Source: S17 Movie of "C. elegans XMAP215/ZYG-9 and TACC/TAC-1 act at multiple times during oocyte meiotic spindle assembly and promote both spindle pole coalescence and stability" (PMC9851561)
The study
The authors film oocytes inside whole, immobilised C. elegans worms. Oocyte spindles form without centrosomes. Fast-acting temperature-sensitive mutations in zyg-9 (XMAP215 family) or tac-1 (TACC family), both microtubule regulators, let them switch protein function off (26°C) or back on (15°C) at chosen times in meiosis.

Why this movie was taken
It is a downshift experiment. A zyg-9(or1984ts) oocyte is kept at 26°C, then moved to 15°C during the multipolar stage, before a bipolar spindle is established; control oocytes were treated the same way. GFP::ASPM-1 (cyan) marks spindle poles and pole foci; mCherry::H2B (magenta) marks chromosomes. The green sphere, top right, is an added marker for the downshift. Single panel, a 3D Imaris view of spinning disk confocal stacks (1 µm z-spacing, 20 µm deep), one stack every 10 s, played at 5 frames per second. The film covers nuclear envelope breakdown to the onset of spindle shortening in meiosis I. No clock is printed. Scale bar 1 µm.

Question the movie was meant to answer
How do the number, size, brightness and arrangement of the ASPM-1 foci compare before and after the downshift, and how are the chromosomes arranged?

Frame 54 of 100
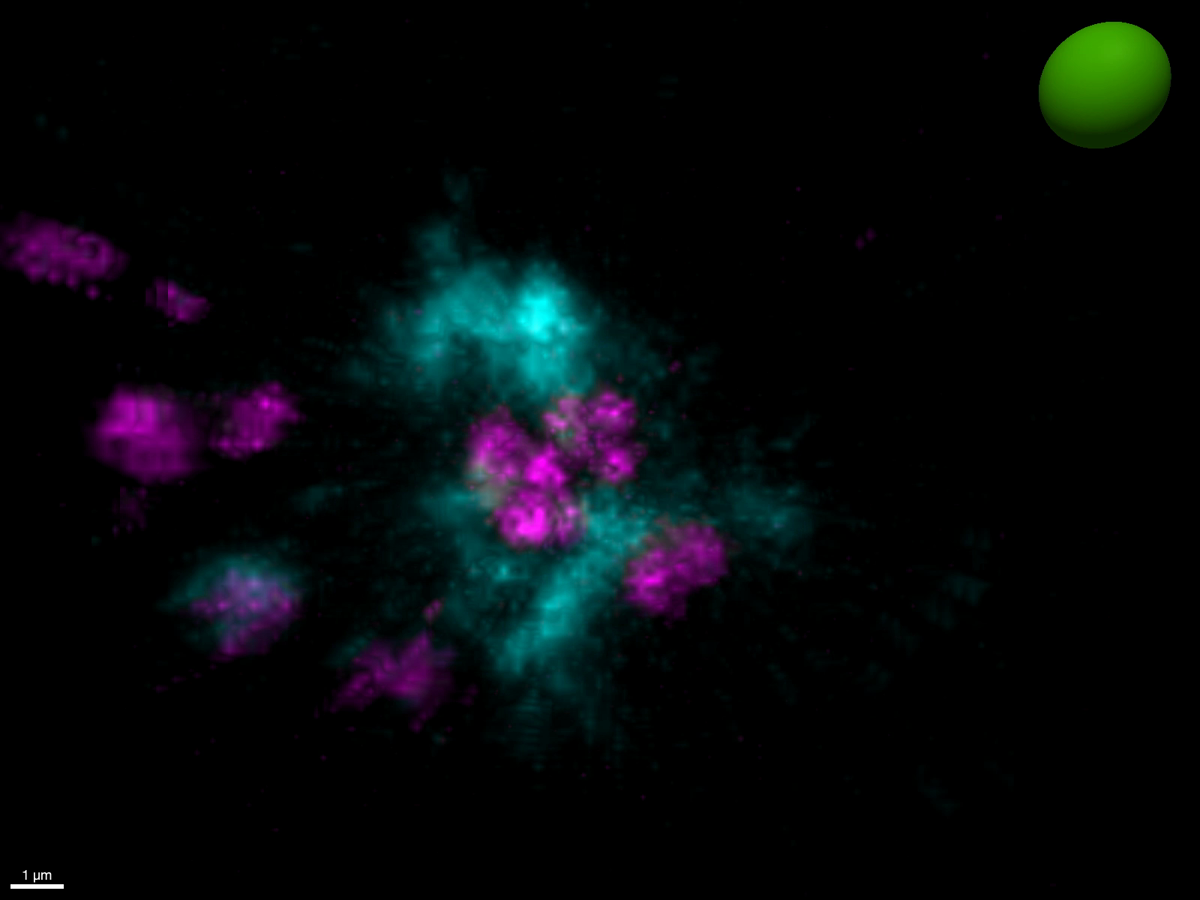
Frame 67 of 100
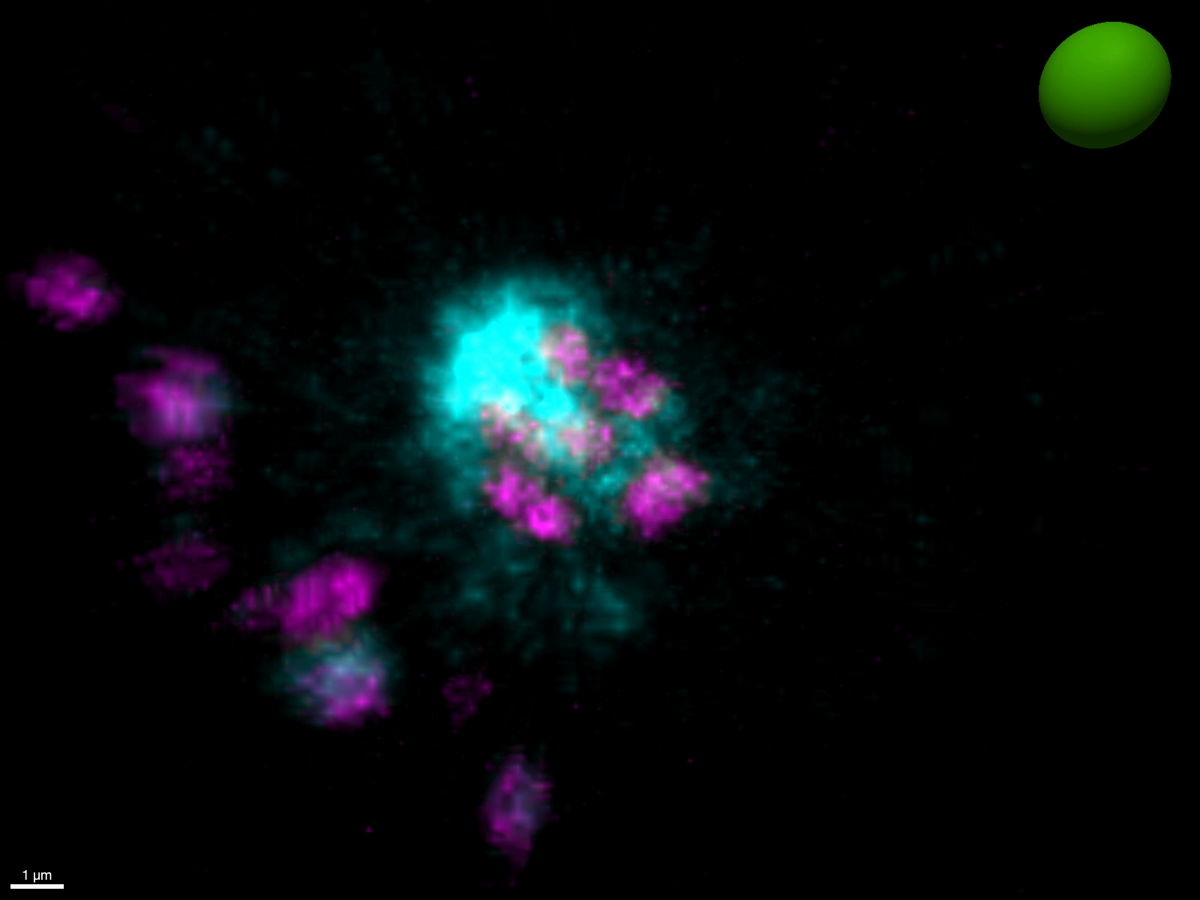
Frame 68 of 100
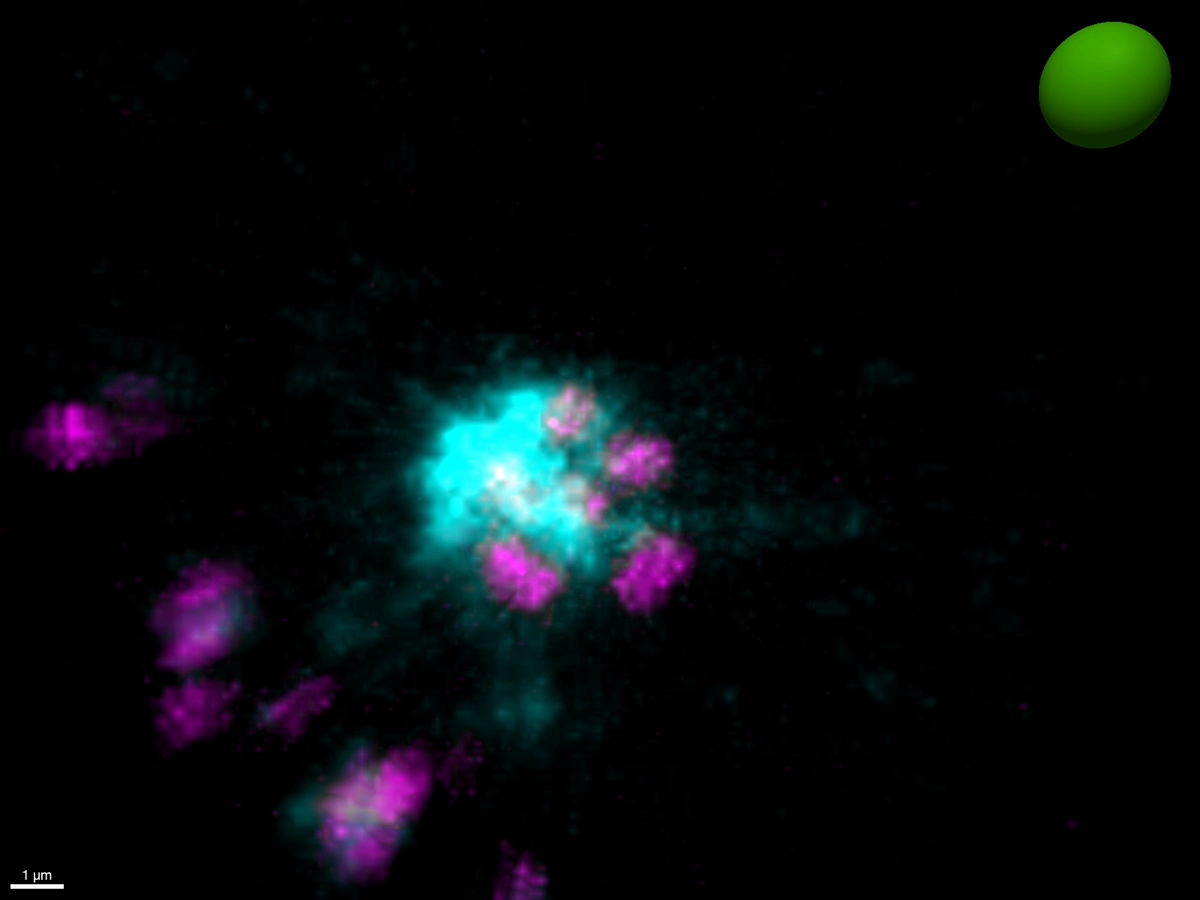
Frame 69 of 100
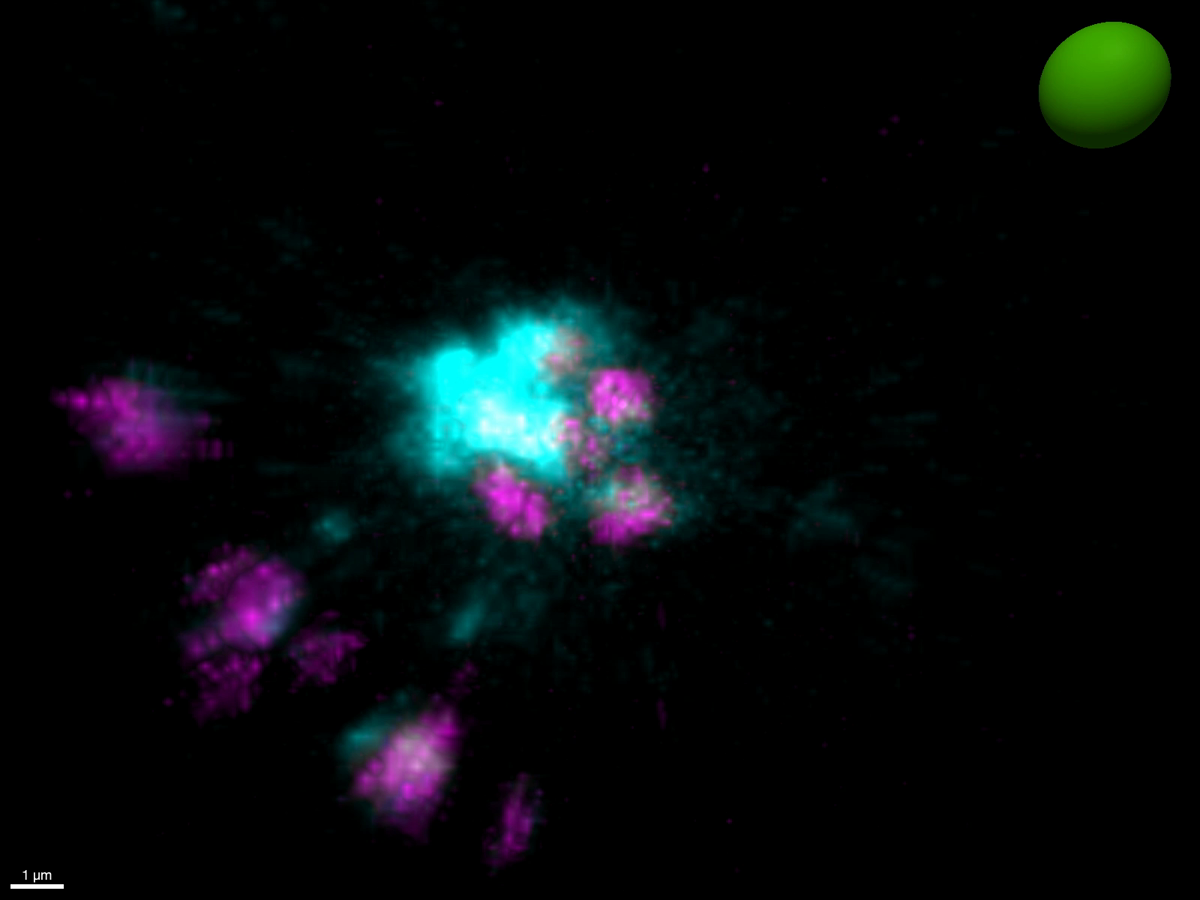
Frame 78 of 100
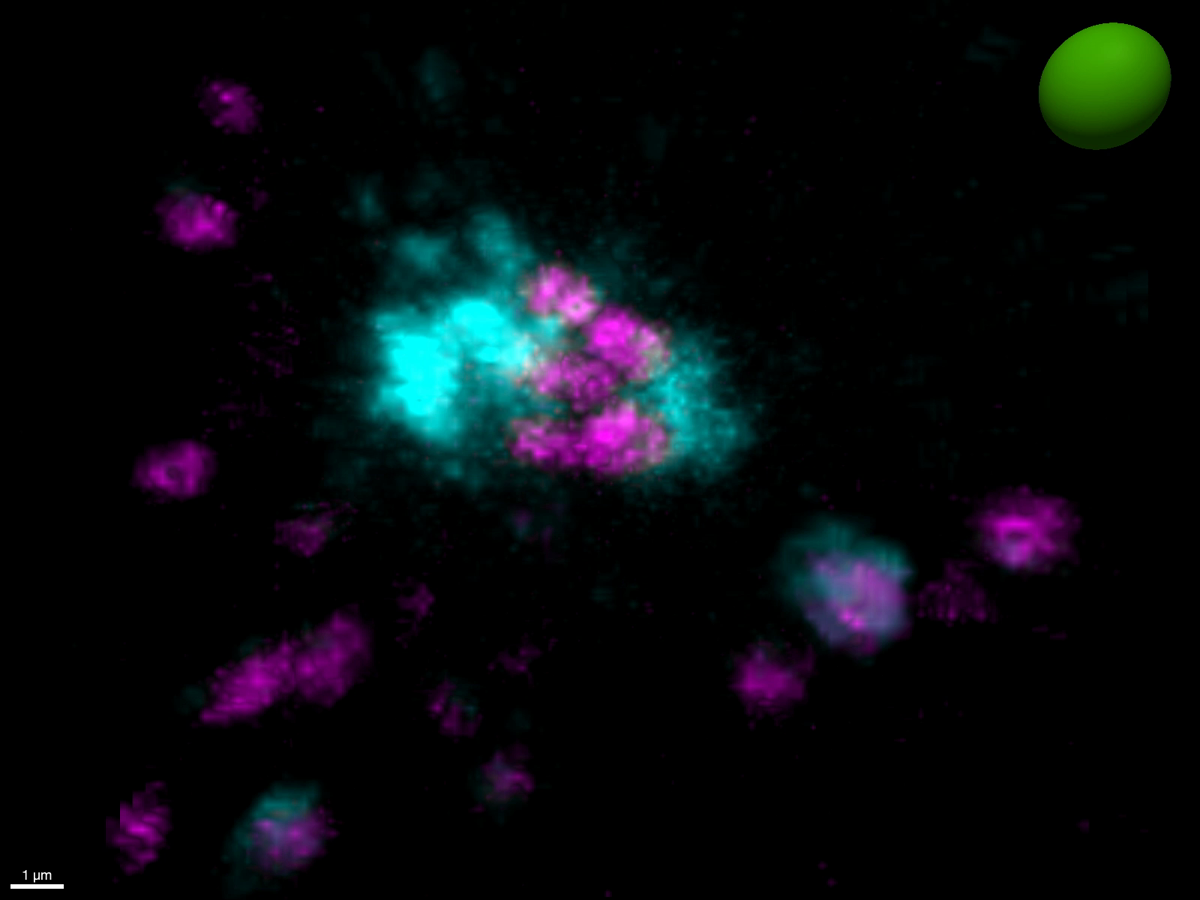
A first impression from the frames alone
The final two poles may come from an unequal regrouping: two major poles fused into one, and a minor focus became the second pole. Seen: the strongest pre-shift pole can be followed as fan, cap, two-lobed focus (frame 57) and then the dominant mass. The second strong pole broke into patches beside and below the bivalents (frames 57-60). ASPM-1 then wrapped one flank of the bivalents (63-66), and the opposite side faded. The first compact signal on the future weaker side is a small focus touching the outlying bivalent (71), where a faint streak had lain since about frame 40. Inference: the second strong pole may have slid around the chromosomes into the dominant one, leaving the weak focus beside the outlying bivalent to found the second pole. This would explain the lasting pole inequality better than generic poor focusing, and it implies that rescue regroups existing foci without balancing them. The notes treat the second strong pole as simply fading or being hidden by rotation.

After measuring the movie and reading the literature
Second spindle pole's origin remains uncertain after rescue
In one egg cell in which ZYG-9 is switched back on, a patch near one large spindle pole merges on screen with the strongest pole, while the small final pole grows where pole material already lay between the chromosomes, so a clean two-into-one fusion is not shown.

The tests that would decide this, tracking foci in the raw 3D stacks and photoconverting one pole, cannot be run here. Everything below is one oocyte in a rendered projection, and 0 of 4 other movies clearly repeats it; none of those is another zyg-9 downshift.

An oocyte builds its spindle by merging pole foci into two. Here ZYG-9 is switched back on with four prominent foci present, and the reader proposed that two major poles fused while a minor focus founded the second pole.

Part of this is seen. The upper pole is followed as fan, cap and compact mass. The lower pole shows a streak and a left patch. That patch is distinct at frame 64 and nearly continuous with the dominant mass at 65-66. With six bivalents as landmarks, left-sector ASPM-1 rises from 55 to 130 between frames 58 and 66 even with added tracking error. The bivalents turn 16 degrees or less in plane, so rotation alone is a poor explanation.

The rest is weaker. Inner maxima lie between the central and outlying bivalents in 12 of 12 frames 56-67, before the reader's frame 71. The outer streak fades by 62-64 and cannot be followed to the later focus. The lower pole is bridged to the inner material at 52-58, so sources mix.

Several measurements also count against my reading. Left and lower sectors rise together from 58 to 62, so transfer is not shown. The later left gain depends on the chosen axis. The inner maximum jumps around 60-62 and is barely separate at 68. Total displayed signal rises about 45%, so recruitment may matter as much as movement.

Lasting inequality does not require unequal fusion: an upshifted control has a roughly 3 to 1 imbalance before evening out, while the downshifted control is near balanced.

The source paper reports dispersal then coalescence, with fusion favoured by opposing fission. Fig 4K shows this oocyte but skips about frames 56-78. Its focus plots stop 180 s after downshift, and Table 2 counts splits, not fusions. S2, S5, S7, S8 and Fig 2 do not trace pole origin. Earlier papers already describe coalescing foci.

My reading, at about 50%, is mixed re-coalescence: the left patch joins the dominant pole and inner ASPM-1 helps build the weaker one. Merging in projection is seen; depth, movement, inheritance and cause are untested. It is an unreported detail of a known process.

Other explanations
1. Reader's version, second strong pole fuses whole into the dominant and a minor F-side focus founds the second pole: about 20%. FOR: left patch merges, lower sector empties, compact F-side signal at 70-73. AGAINST: streak not continuous, inner signal predates 71, lower pole bridged to it.
2. Local loss and recruitment with little sliding: about 17%. FOR: total up about 45%; left and lower rise together at 58-62; left peak jumps in one frame. AGAINST: visible patch contact at 64-66. Needs photoconversion.
3. The second strong pole itself becomes the weak pole after loosening: about 10%. FOR: bridge at 52-58; lower falls as F side rises after 64. AGAINST: a separate left patch merges with the dominant mass.
4. View rotation or rendering alone: about 3%. AGAINST: bivalents turn 16 degrees or less in plane, with limited foreshortening before 71.
Lasting inequality does not need fusion: control S13 has ratios about 2.6-3.3 (frames 56-62), falling to 1.4 at 66; this oocyte about 2.8-5.2 late (frames with one basin per pole), all from clipped display values.

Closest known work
PMC9851561 (source, opened): nearest; same oocyte, dispersal then coalescence and fusion. Left as new: only which focus goes to which final pole, which is not proven here. PMC7328010 (opened, passages): ASPM-1 foci coalesce to two poles; after ZYG-9 knockdown they fuse then break apart; no rescue or lineage in those passages. PMC9757581 (opened, passages): nascent poles merge, ZYG-9 loss splits poles; no restoration in those passages. PMC4501430 (abstract only): mouse MTOCs fragment, then regroup into two equal poles. PMC8963883 (abstract only): dynein keeps poles intact.

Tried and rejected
A threshold-mask angular plot was unstable before about frame 60 and was replaced by tracking six bivalents. One script failed on a library argument, another on an index. A ray through F missed the off-axis streak, so a sector search was used. Fixed-disc values are support only. Rank test of bivalent motion (residuals 9.5 and 4.9 px) does not separate tilt from rearrangement. The moving-axis left gain after frame 70 is dropped as axis-dependent. Final-pole ratios use clipped values, and some frames split one pole into two basins, so they are rough.

